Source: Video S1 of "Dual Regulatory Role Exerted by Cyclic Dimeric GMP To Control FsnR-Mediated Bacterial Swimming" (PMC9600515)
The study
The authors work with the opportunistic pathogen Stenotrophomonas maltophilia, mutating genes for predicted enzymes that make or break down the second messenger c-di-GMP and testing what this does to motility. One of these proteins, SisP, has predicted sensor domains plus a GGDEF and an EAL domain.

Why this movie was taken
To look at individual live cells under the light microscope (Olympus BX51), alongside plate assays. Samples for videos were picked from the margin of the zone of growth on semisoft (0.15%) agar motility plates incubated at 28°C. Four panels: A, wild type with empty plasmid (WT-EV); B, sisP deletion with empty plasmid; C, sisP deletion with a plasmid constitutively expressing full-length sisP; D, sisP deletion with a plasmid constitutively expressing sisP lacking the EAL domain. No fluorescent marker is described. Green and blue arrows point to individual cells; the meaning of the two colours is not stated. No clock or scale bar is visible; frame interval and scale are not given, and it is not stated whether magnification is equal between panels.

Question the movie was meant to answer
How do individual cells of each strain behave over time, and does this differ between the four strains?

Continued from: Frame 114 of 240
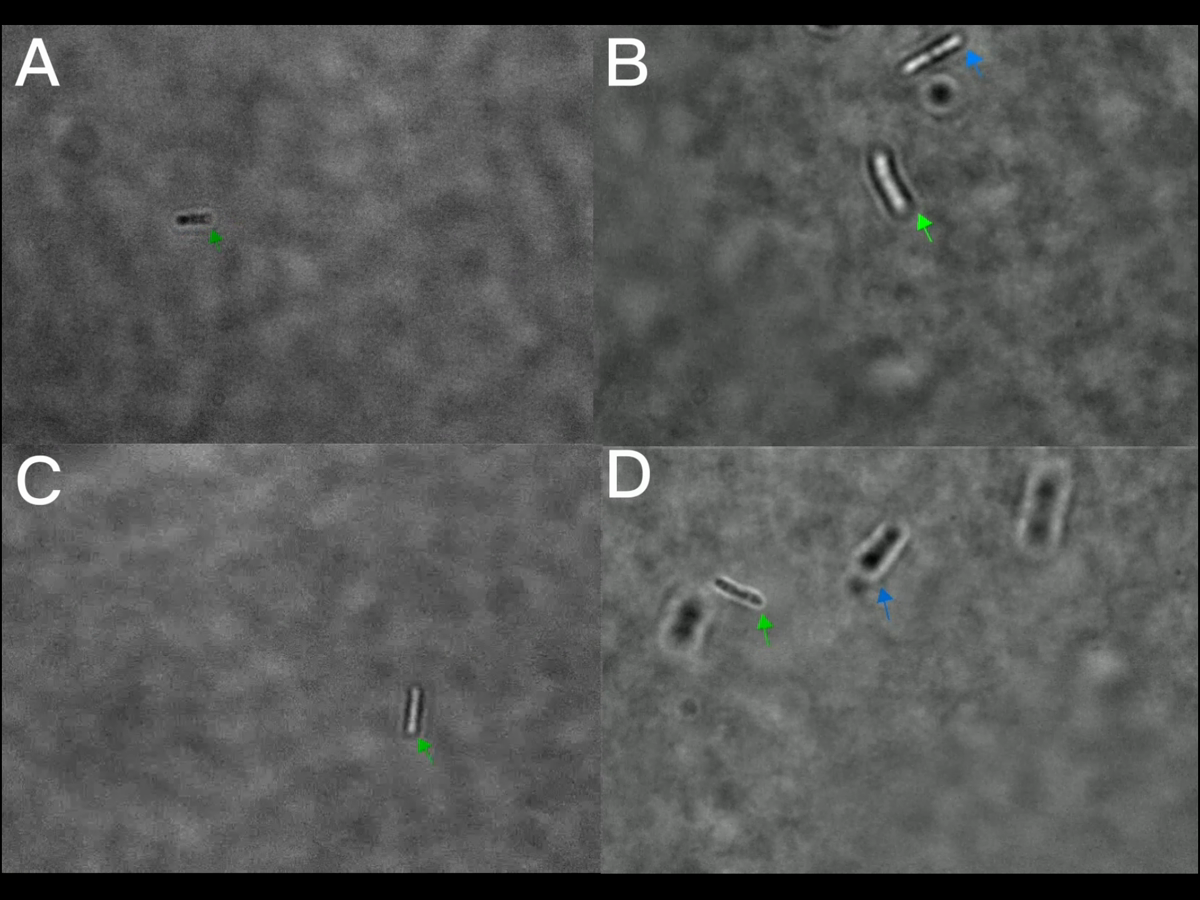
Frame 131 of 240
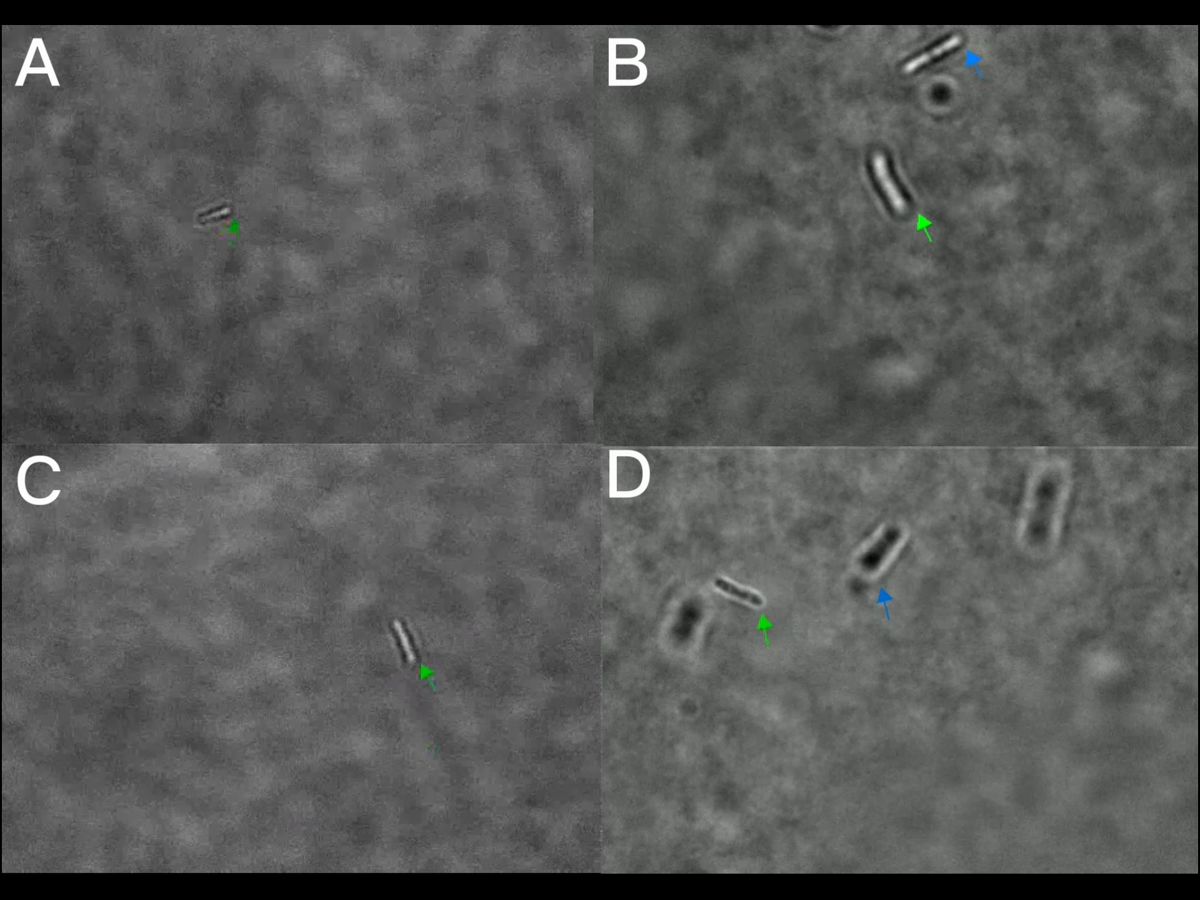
The wild-type cell is still travelling in its reversed direction, slowly and almost straight. It covers about 0.7 of a body length in two steps, against nearly two before it reversed, while the full-length *sisP* cell advances one and a half and turns about 25 to 30 degrees on its steady arc. The wild-type cell's axis tips counterclockwise by 10 to 15 degrees, but its heading changes little. The loss of pace began with the reversal, so a change of swimming mode is a likelier cause than fading thrust. In *Pseudomonas putida*, another bacterium with polar flagella, cells that wrap the bundle around the body swim about half as fast and mostly straight (PMC5711944), and *Helicobacter pylori* is slower when pulled than when pushed (PMC7834020). The flagella cannot be seen here, so either is a guess.

The EAL-less cells and one deletion cell hold still. The bent deletion cell rocks by 3 to 4 degrees about its position without travelling, again as a loosely held rod would.

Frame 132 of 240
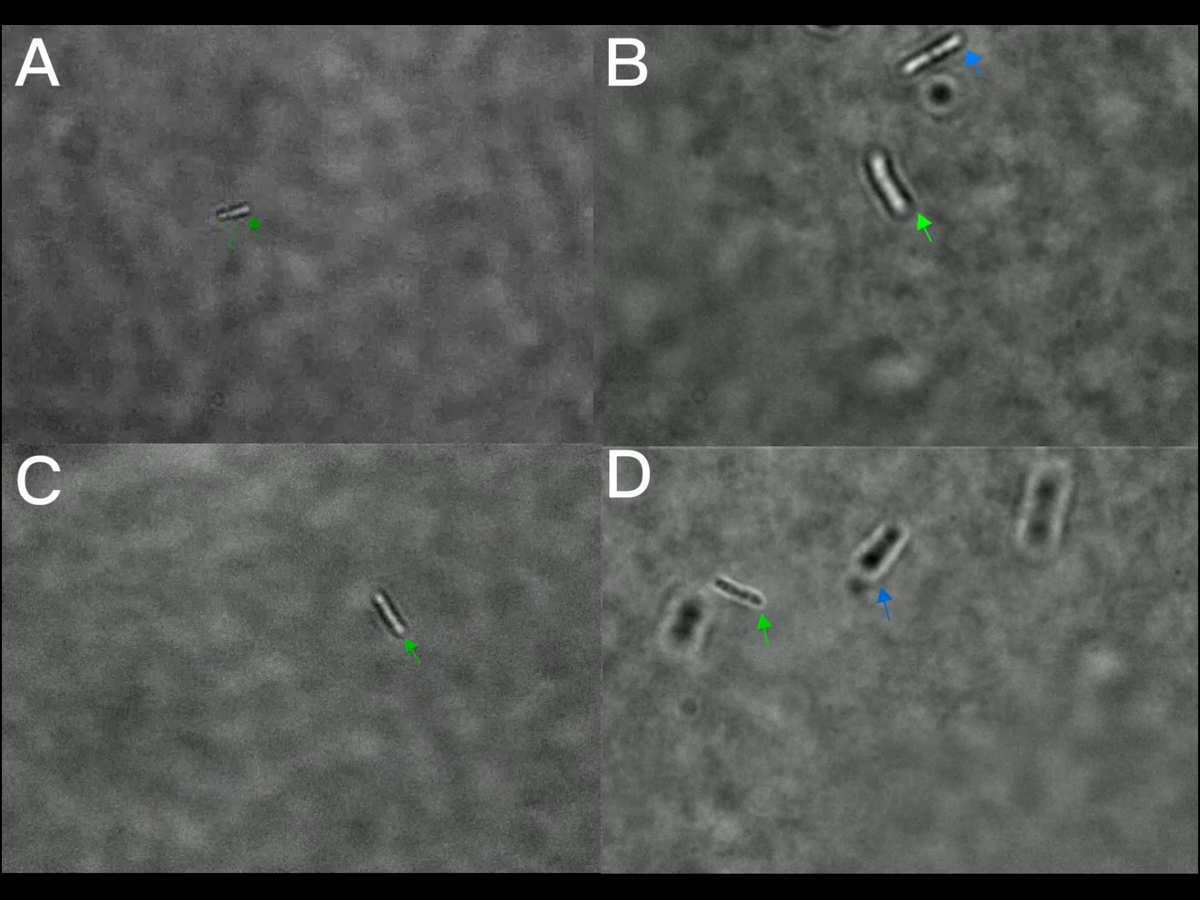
The wild-type and full-length *sisP* cells both swim on in one shared step, each moving nearly along its long axis, as expected for a rod driven by a polar flagellum. The wild-type cell covers roughly half a body length in its reversed direction, its longest step since it turned back but still only a little over half its earlier travel per step. Its axis tips clockwise by about 10 degrees, undoing most of its last tilt, so these swings look more like wobble than steering. A cell that keeps its heading through such wobble is still under thrust.

The complemented cell advances about two-thirds of a body length and turns counterclockwise by roughly 10 to 15 degrees, still on the same arc and still consistent with steady thrust near a surface.

The deletion and EAL-less cells do not travel while both swimmers move, still without showing whether motor, flagellum or adhesion is responsible.

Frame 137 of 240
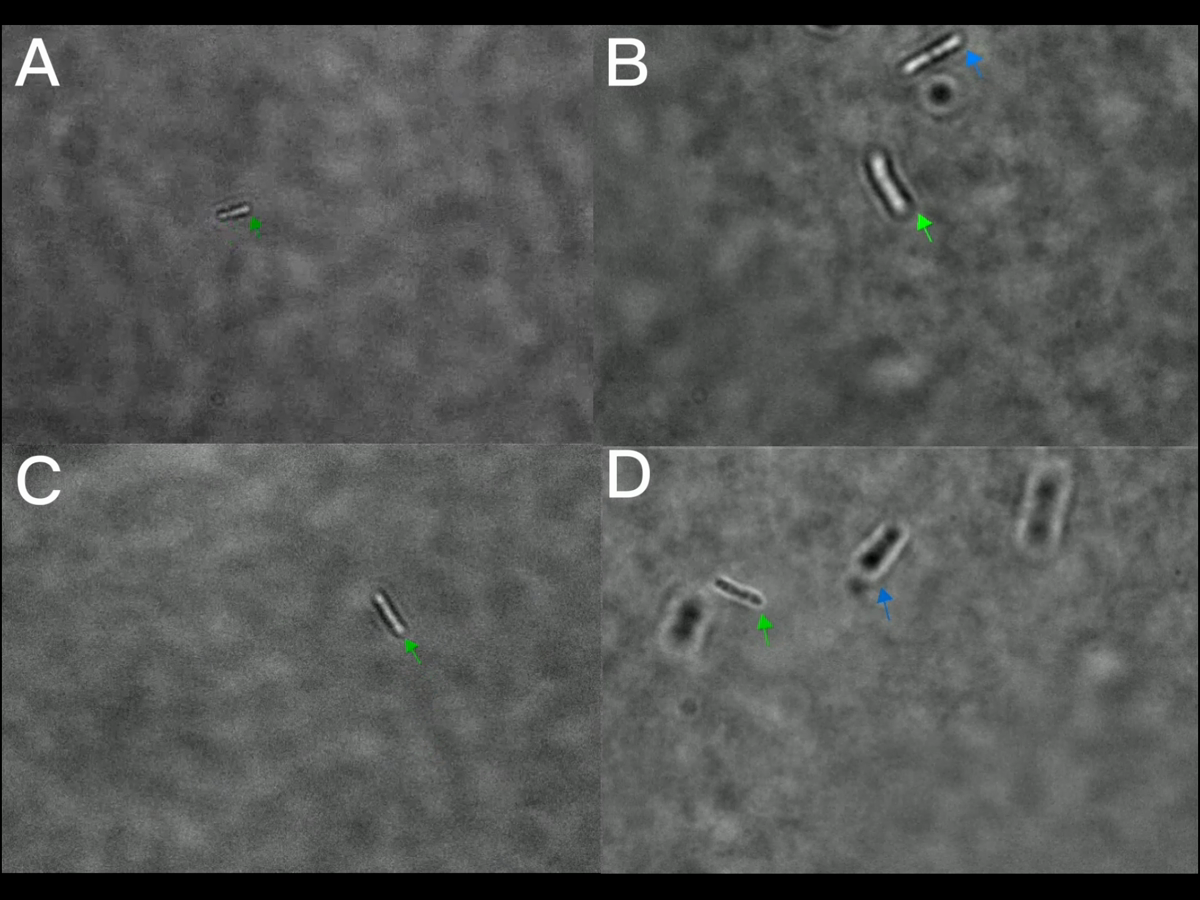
No cell visibly changes here: the wild-type and full-length *sisP* swimmers keep the same position, angle and focus, and the deletion and EAL-less cells stay as they were. Both swimmers were under way one step earlier, and a micrometre-sized rod whose motor had just stopped would still jiggle and drift in depth. Their complete, simultaneous stillness therefore again points to repeated video frames, probably not to idle motors.

This hold says nothing new about thrust, turning or the wild-type cell's recent loss of pace, and the stillness of the deletion and EAL-less cells cannot count as further evidence of immobility. With swimming shown only as jumps between holds, the movie can reveal direction and net path, but not moment-to-moment motor speed or a brief pause.

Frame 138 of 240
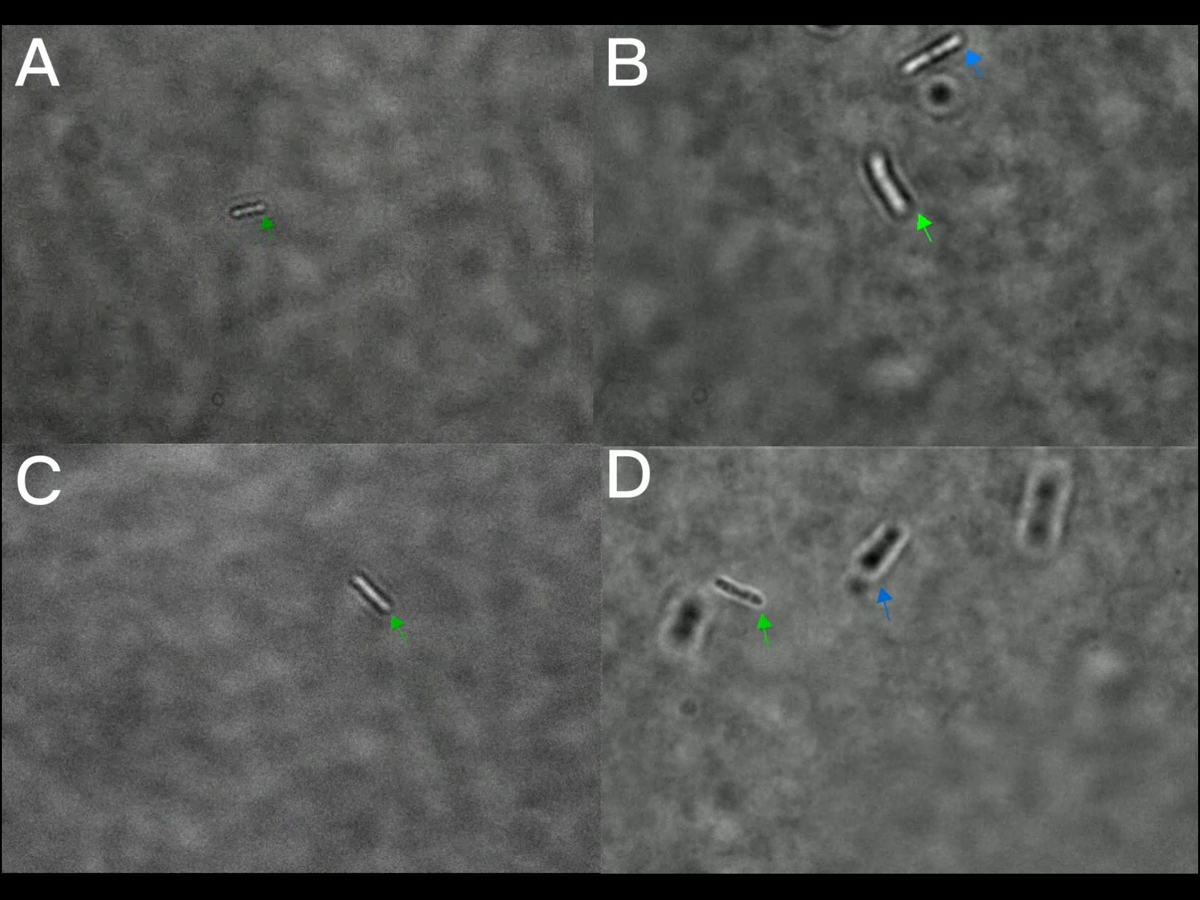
The wild-type and full-length *sisP* cells are both swimming again, each driven nearly along its long axis in one shared step. Their simultaneous restart confirms that the last hold was not two motors idling. The complemented cell advances about 0.6 of a body length and turns counterclockwise by roughly 10 to 15 degrees, staying on its arc as expected for steady thrust beside a surface.

The wild-type cell covers about 0.35 of a body length with almost no turn, still in its reversed direction. Before it turned back it outpaced the complemented cell, but it has trailed it in every step since. This lasting drop fits a slower swimming mode after reversal. Its nearly straight path could mean that this mode is steered less by the surface, that the cell has moved away from the surface, or that it swims at a tilt; reduced thrust remains possible.

The deletion and EAL-less cells again do not swim while time visibly passes in the swimmers' panels.

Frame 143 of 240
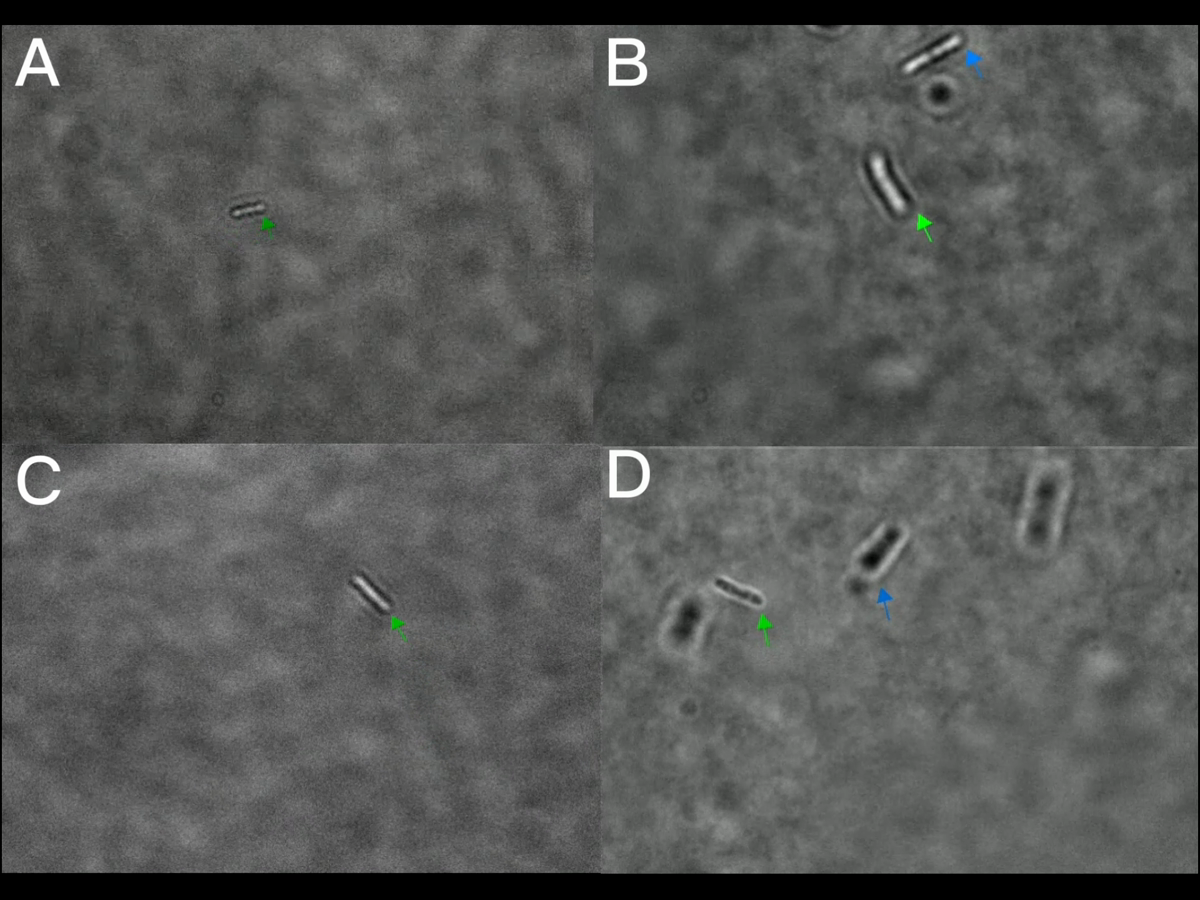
No cell visibly moves, turns or changes focus here. Both swimmers were under way one step earlier, so this is again a run of repeated images rather than two idle motors, and the stillness of the deletion and EAL-less cells adds no evidence.

Holds like this separate the steps at a regular spacing of about six frames throughout, so uneven sampling does not explain the wild-type cell's slowing. Until it turned back, it covered about 0.9 of a body length per step; since then it has covered only about 0.3 to 0.5. The complemented cell, which has not reversed, has kept roughly the same travel per step over the same period. The drop therefore belongs to the wild-type cell and its change of direction, although swimming at a tilt could add to it. The complemented cell's steady pace suggests that full-length SisP supports sustained motor output, though this is one cell.

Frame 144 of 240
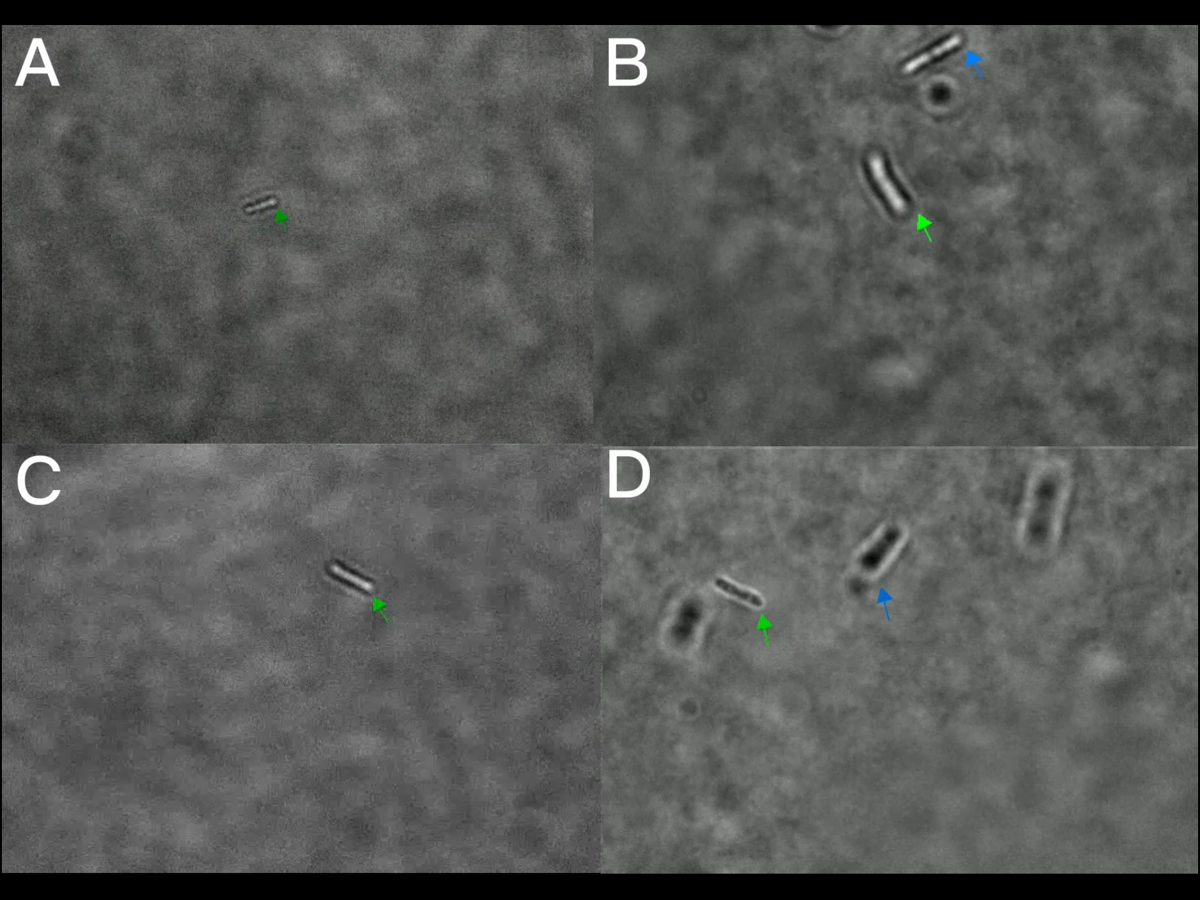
The wild-type cell is still swimming slowly in its reversed direction. It advances about 0.4 of a body length along its axis and turns counterclockwise by only 5 to 8 degrees. The full-length *sisP* cell covers about half a body length and turns about 15 degrees, holding its tight arc as expected for steady thrust beside a surface.

The wild-type cell's path has stayed nearly straight since it turned back. At this scale drag dominates, so a motor that only ran slower should reduce speed and turning together and leave the circle's radius roughly unchanged. The straighter path therefore points to something more than weaker thrust, such as a wrapped flagellar bundle, a tilt, or a larger gap from the surface. A plain reversal beside the same surface should also bend the path clockwise, and that is not yet evident.

The deletion and EAL-less cells do not travel. The bent deletion cell has swung back counterclockwise by several degrees over the last few steps, so its rocking continues within narrow limits.

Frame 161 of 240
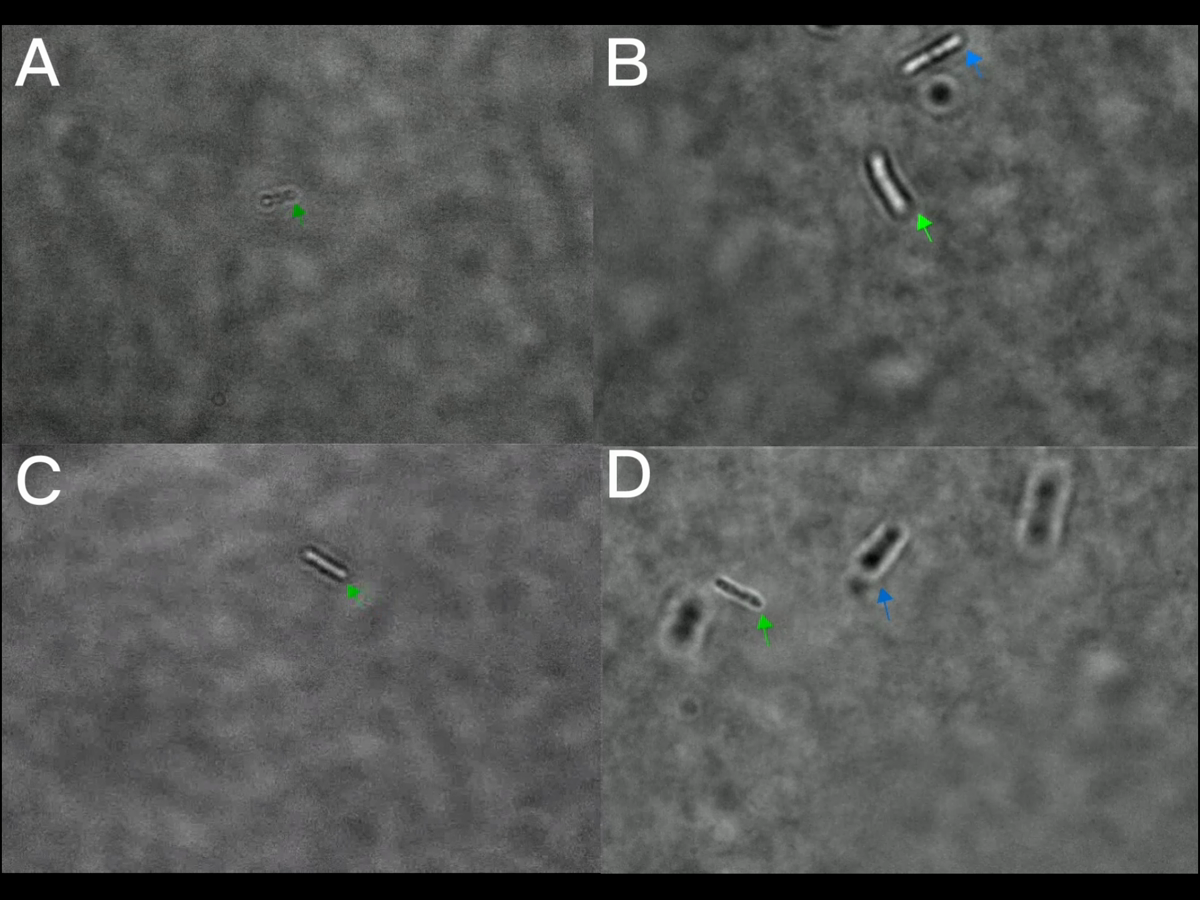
The wild-type and full-length *sisP* cells both still swim, but slowly. The wild-type cell gains only about half a body length over two steps. Its axis tips roughly 10 degrees counterclockwise and then back, while its outline fades. This back-and-forth is more like wobble or tilting than a sustained circle, and fits a cell rising or sinking out of focus.

The complemented cell now covers only about 0.3 of a body length per step, down from about half, still along its long axis but with almost no turn. My inference of sustained motor output from its steady pace therefore looks premature. Weaker thrust alone should shrink turning and travel together, so the straighter path hints at a change in surface distance, though so short a track is uncertain. Both swimmers slowing in separate recordings also leaves open a shorter real time per step.

The deletion and EAL-less cells remain fixed, so even slowed swimming still separates the strains.

